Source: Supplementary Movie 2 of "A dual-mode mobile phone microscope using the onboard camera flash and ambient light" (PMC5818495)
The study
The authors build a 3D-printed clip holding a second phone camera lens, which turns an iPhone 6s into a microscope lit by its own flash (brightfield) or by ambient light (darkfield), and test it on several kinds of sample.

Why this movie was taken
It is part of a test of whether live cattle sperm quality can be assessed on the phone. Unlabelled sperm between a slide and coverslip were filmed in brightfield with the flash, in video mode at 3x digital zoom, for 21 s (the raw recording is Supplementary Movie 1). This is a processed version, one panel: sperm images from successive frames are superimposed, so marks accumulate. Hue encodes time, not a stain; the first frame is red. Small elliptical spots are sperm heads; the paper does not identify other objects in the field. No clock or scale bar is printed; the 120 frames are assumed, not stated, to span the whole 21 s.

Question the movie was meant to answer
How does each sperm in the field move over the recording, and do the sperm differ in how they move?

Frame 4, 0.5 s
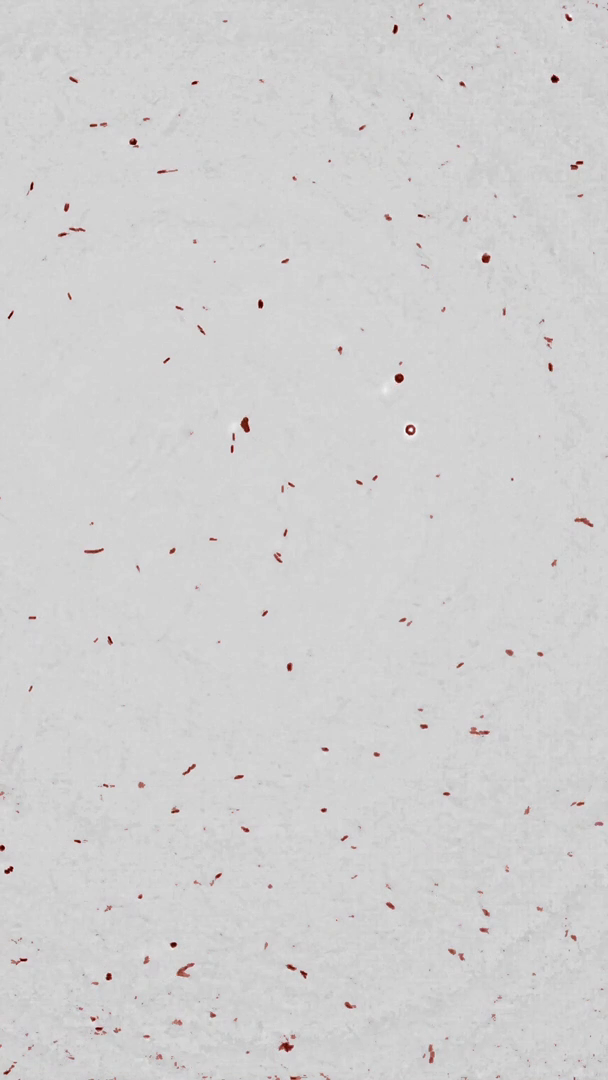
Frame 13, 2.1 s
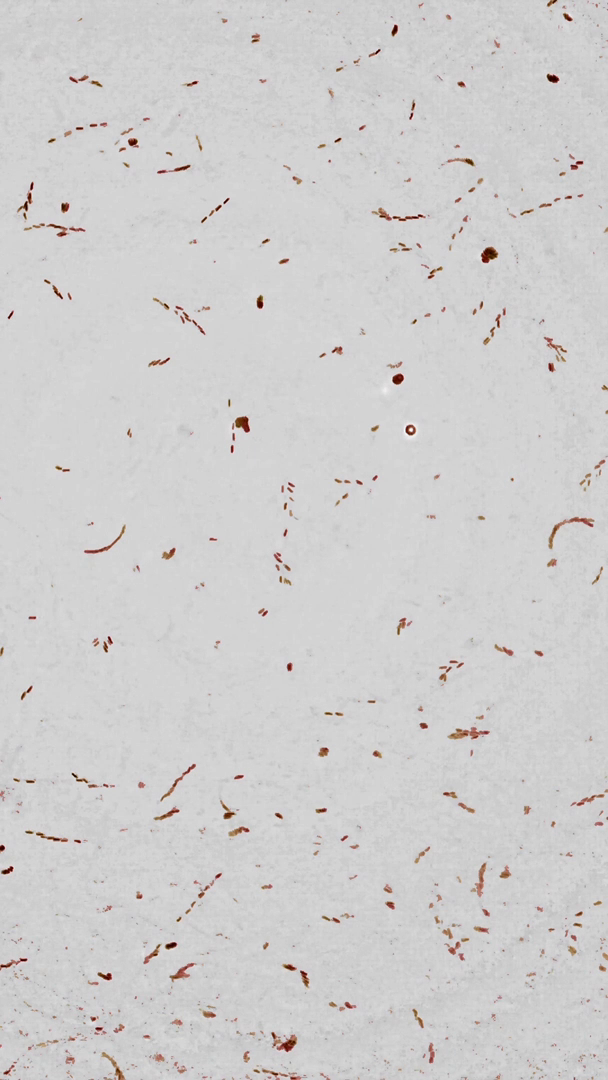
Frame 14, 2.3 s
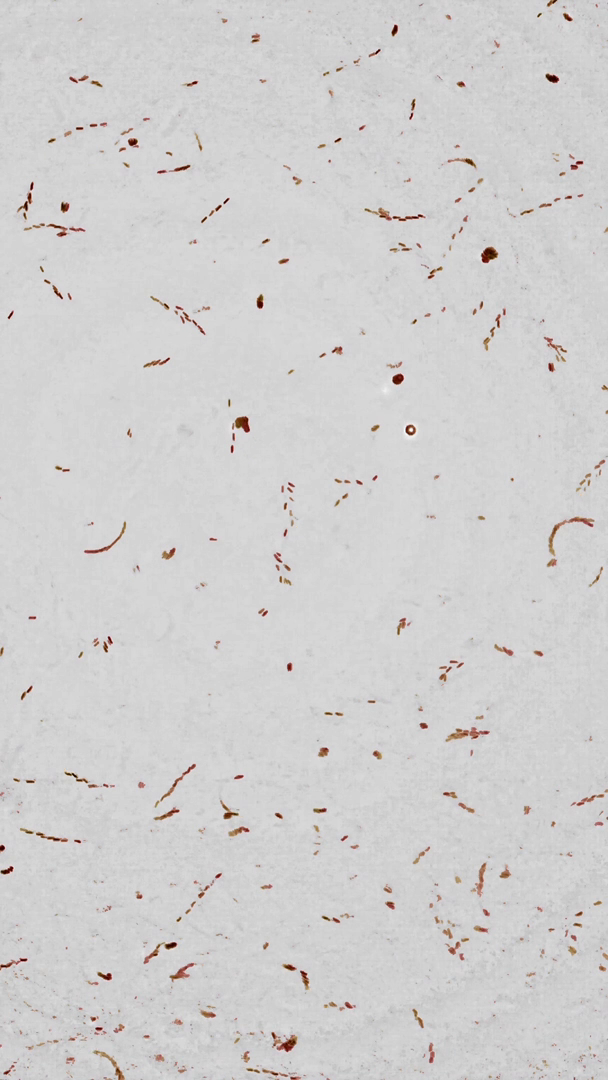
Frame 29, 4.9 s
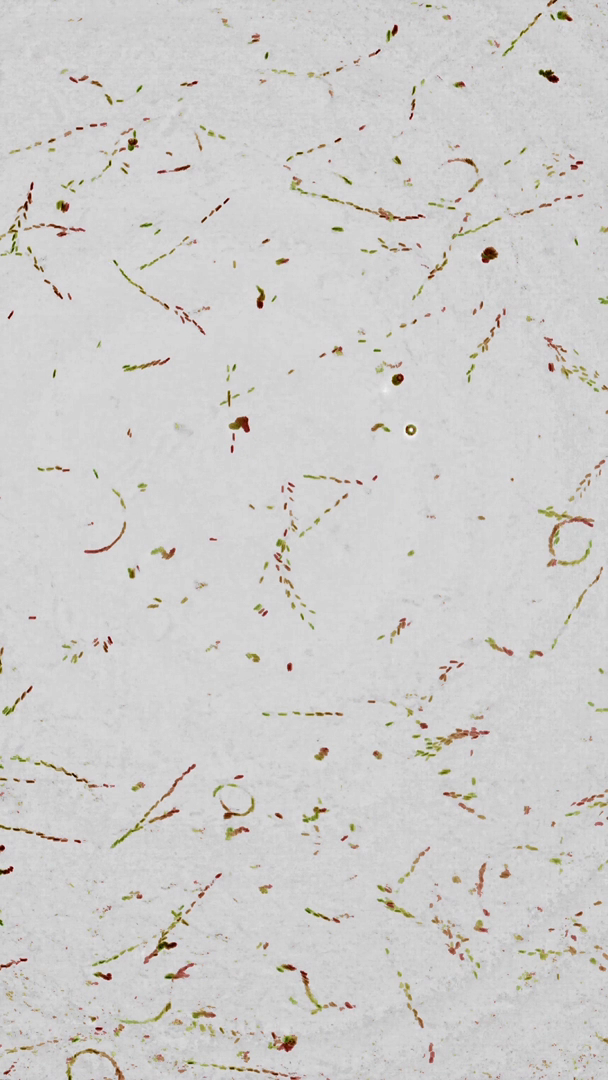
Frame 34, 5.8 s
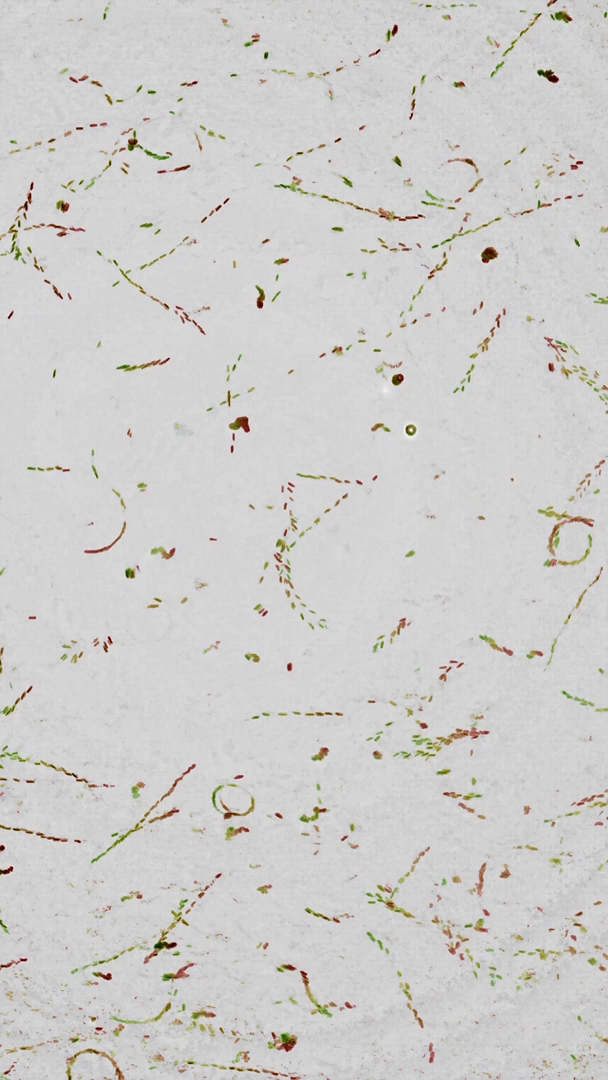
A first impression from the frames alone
Loop, straighter run, then a loop of opposite hand: possible switching between a non-rolling and a rolling mode. Frames: the arc-maker lays a smooth counterclockwise arc, then only separated marks on a straighter stretch lasting a few seconds, then a smooth clockwise arc of similar tightness that completes a circle. The upper-right cell leaves a clockwise loop along a nearly straight path and later draws a counterclockwise loop about one loop-width away. Established: bull sperm that roll infrequently are reported to flip circling direction while keeping similar curvature. Inference: the intermediate run may be more than one half-roll. It could be a temporary spell of continuous rolling that ends when the cell settles on one face. If the face were chosen at random, about half of such spells should end with the original hand. About three probable flips were noticed and no unflipped return, but a flip is easier to notice.

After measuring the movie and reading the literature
Bull sperm flips its circling direction quickly
Two bull sperm in one video each switch once from circling one way to circling the other, but the path reverses within about a second rather than through a straight swim lasting seconds, and such flips are already described for bull sperm.

Two tests could not be run: rolling was not resolved, and flipped and unflipped returns could not be counted across a population. What follows rests on two cells, one flip each.

Sperm whose tail beats more strongly to one side swim in circles unless rolling averages the bias away. A circling cell that turns over should circle the other way. The first reader saw loop, straighter run and opposite loop, and proposed that the run was a temporary spell of continuous rolling.

I tracked both cells in the raw recording of the same field. The flip is real in 2 of 2. The arc-maker goes from a counterclockwise arc of radius 37 px to clockwise arcs, first of 37 px and later variable, at steady speed. The upper-right cell goes from clockwise, 29 px, to counterclockwise, 24-28 px.

The straight run of seconds is not there in 2 of 2. Movie 2 prints only dark heads, so a faint head leaves scattered dashes. Through its 3.5 s stretch the arc-maker turns 77 degrees one way and then 106 degrees the other. A fit to position and head axis accepts a straight piece of up to about 1.3 s and strongly rejects 2 s or more; simulated 2.0 and 3.5 s pieces were recovered 6 of 6 times. The same fit cannot tell an instant flip from a 1 s run. Head axis speaks against an instant flip in the arc-maker: it is nearly flat for about 1.2 s and briefly turns the wrong way.

Part of the reader's idea passed its own test in one cell. Straight swimmers are dark in a median 24% of frames, curved segments in 68%. The arc-maker is dark in all frames before the stretch, 21% within it and 92% after. But it keeps turning there, and in 3 of its 4 faint episodes the hand did not change. The upper-right cell was faint for only about 0.7 s at its flip. Faintness may be tilt, attempted rolls or focus; the cause is untested.

The source paper plots these tracks in Fig. 5b without mentioning hand; its supplement covers other cells. The nearest paper describes the flip in bull sperm: infrequent rolling reverses circling without significantly changing curvature, and rolling can be suppressed and reactivated. Switching between circling and wandering is also in print, as is flicker without rolling in mouse sperm. I conclude that these two cells most likely show ordinary roll-over flips, already known.

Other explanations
1. Continuous rolling for the whole multi-second stretch (the reader's idea): about 5%. For: in the arc-maker, faintness begins and ends with the stretch, and 21% visible is close to the 24% of straight swimmers. Against: the path turns 77 deg one way and 106 deg the other inside it, and 2.0-3.5 s straight fits badly. The upper-right cell has no multi-second stretch at its flip (faint t105-114, about 0.7 s).
2. A short spell of about 1 s with several half-rolls: not excluded and included in the main explanation. The fits do not separate it from one half-roll.
3. Faintness is tilt, defocus or compression rather than rolling: likely part of the signal. In the arc-maker 1 of 4 faint episodes carried a flip; the others (t124-140, t172-183, t199-204) kept the same hand. Turning was normal in the first two (2.2-2.4 deg/frame) but about half-rate in the third (1.2). It does not explain the change of hand.
4. Head stays unrolled and the beat bias itself reverses: about 8%; not tested, as the tail is unresolved.
5. Two sperm joined by eye: about 2%. The head is unseen for t57-68, but speed and position match across the gap.

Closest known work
NEAREST: PMC8387022 (opened at passages), bull sperm. In 1-2% PVP some circling cells (<10%) roll infrequently, which changes direction CW to CCW or back and relocates the circle centre without significantly changing curvature (Fig. 1I, Video 4); Fig. 1K shows reversible progressive-circular transitions by suppression and reactivation of rolling. Same species, same flip. Different: rolling was resolved there; here it is not and the medium is not stated in the passages read.
PMC13187331 (opened at passages), bull sperm: repeated switching between circling (67 s) and rolling, wandering (35 s) periods under caffeine in 1% PAM; the reader's mode switch at a longer time scale.
PMC4354980 (opened at passages), mouse sperm: a single productive roll reverses circling; abortive rolls flicker, so the optical signal is not a reliable sign of rolling.
PMC4667638 (opened at passages), bull sperm: intermittent planar non-rotating swimming near a surface, about 1 s.
Left as new: only the long flicker around one flip in one cell.

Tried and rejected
Automatic tracks broke at faint stretches, so the two cells were followed in a corridor around hand-picked anchors. The t87-102 circle fit was corrupted by a passing sperm near (472,545) and ignored. Early path fits used position only and seemed to favour an instant flip; some fixed-straight fits in a check stuck in local minima. The joint fit with head axis replaces them and weakens "instant" to "about 1.3 s or less". A possible third flipper at raw (600,40) could not be linked. The circler at raw (885,425) was counterclockwise in every linked segment. The curved-versus-straight visibility comparison is by track segment, not by cell. Darkfield Movie 3 was too dense.

